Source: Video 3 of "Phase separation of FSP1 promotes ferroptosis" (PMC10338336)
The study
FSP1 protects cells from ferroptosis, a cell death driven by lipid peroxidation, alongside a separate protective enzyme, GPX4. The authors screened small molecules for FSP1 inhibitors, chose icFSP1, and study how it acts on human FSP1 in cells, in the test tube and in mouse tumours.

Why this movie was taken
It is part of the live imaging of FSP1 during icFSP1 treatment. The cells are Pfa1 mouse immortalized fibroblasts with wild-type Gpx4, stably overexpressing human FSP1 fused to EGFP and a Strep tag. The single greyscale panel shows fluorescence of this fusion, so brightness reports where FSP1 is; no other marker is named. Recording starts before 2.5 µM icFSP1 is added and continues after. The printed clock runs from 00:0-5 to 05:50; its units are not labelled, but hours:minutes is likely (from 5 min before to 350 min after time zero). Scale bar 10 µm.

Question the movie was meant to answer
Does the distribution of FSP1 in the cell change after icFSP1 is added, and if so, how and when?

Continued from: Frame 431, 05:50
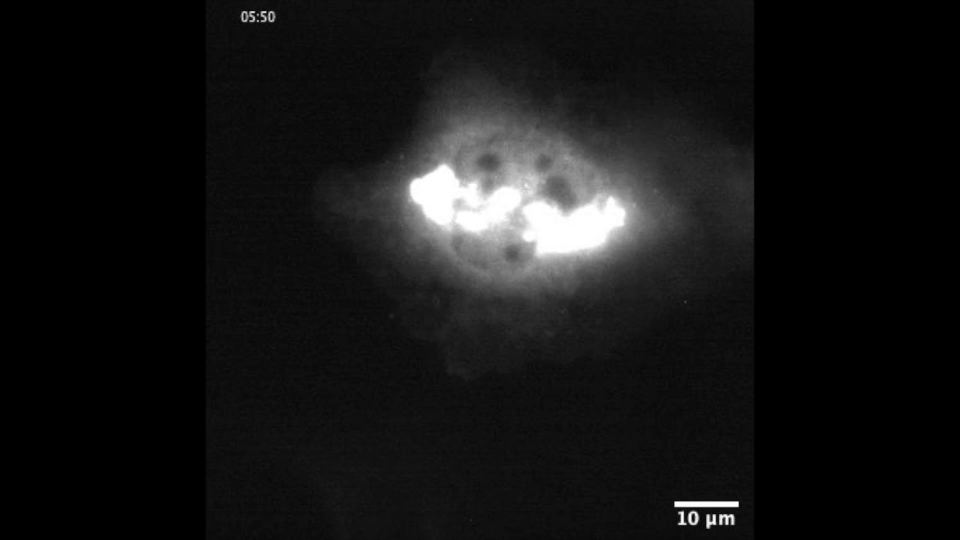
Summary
FSP1 normally works at membranes, where other work shows it regenerates lipid-protecting antioxidants. In this fibroblast, FSP1-EGFP starts out spread through the cytoplasm and is richest around the nucleus. A few grains appear beside the nucleus at 00:10, and by 00:15 puncta fill the cell. Foci multiply until about 00:20, then brighten, coarsen and become fewer, while signal between them falls at onset and over the nucleus until about 00:30; this fits recruitment of existing FSP1. The bodies drift inward from soon after they form, most clearly from 00:45 to 01:55, and pack around the nucleus as the cell keeps extending and withdrawing its edges. By 02:35 some have slid across the nuclear edge to lie over or under the nucleus. Some contacts smooth or round, as in the oval mass at 01:55, while others stay lumpy or separate again. From 02:50 the bodies consolidate, leaving three large irregular masses over the nucleus by 05:50, which probably behave as very viscous or gel-like condensates. The visible footprint shrinks by about a fifth, mostly after 02:00, but the cell stays attached, motile and unblebbed, with GPX4 still available to protect it. In the paper's movie of Gpx4-knockout cells given 10 µM icFSP1, cells instead round up and blister by about 03:50.

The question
Yes, FSP1 redistributes: it is diffuse and perinuclear at 00:0-5 and remains continuous through 00:05, then forms first grains at 00:10 and widespread puncta by 00:15. The bodies are larger and sparser at 00:45, gathered around the nucleus by 01:55, and merged into large masses by 03:55 and 05:50. If the clock is hours:minutes and zero marks addition, onset takes 10–15 minutes. The movie therefore answers whether and when clearly for this one cell, but how only partly. Condensation followed by inward transport and coarsening fits best; clustering of vesicles or lipid droplets is not excluded, because saturation hides internal structure. This movie alone ties the change to icFSP1 only by timing. The paper's reversibility movie strengthens the link: FSP1 stays diffuse for 15 minutes before the compound, forms puncta within 5 minutes of it, and is almost entirely dispersed by 15 minutes of washout. That also argues against irreversible aggregation.

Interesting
FSP1 bodies move inward while much of the cell edge holds or advances. The outermost bodies below the nucleus travel about 23 µm between 00:15 and 01:55, a steady 0.2–0.3 µm per minute. This lies within the range of actin flow in the lamellum of other cells (PMC2535565), but retracting ER or slow dynein transport could also do it. I am confident of the movement, but not its cause. Actin, microtubule and ER markers, with latrunculin, nocodazole or a dynein inhibitor, would separate these.

FSP1 bodies may stiffen with age: a mass rounds by 01:55, yet later masses stay bent and knobby. The paper's FRAP movies agree. Bleached bodies regain roughly two thirds of their lost peak brightness after 120 min of icFSP1 but almost none after 240 min, in one cell each. Bodies from about the same stage of treatment still disperse on washout, so they harden without becoming permanent. An alternative is that little free FSP1 remains to refill bleached bodies at 240 min; bleaching half of a large body would separate the two. My confidence is moderate.

FSP1 masses cross the nuclear edge and end up over or under the nucleus: the ring retreats inward from 01:05 to 02:35 while the lower nuclear edge and a nucleolus-like patch hold their depth, and later masses cover and uncover other patches. I am fairly confident of the relative movement, but not of whether the masses lie above, below or in a fold of the nucleus, or deform it. Three-dimensional imaging with DNA, lamin and actin markers, with and without LINC-complex disruption, would settle this.

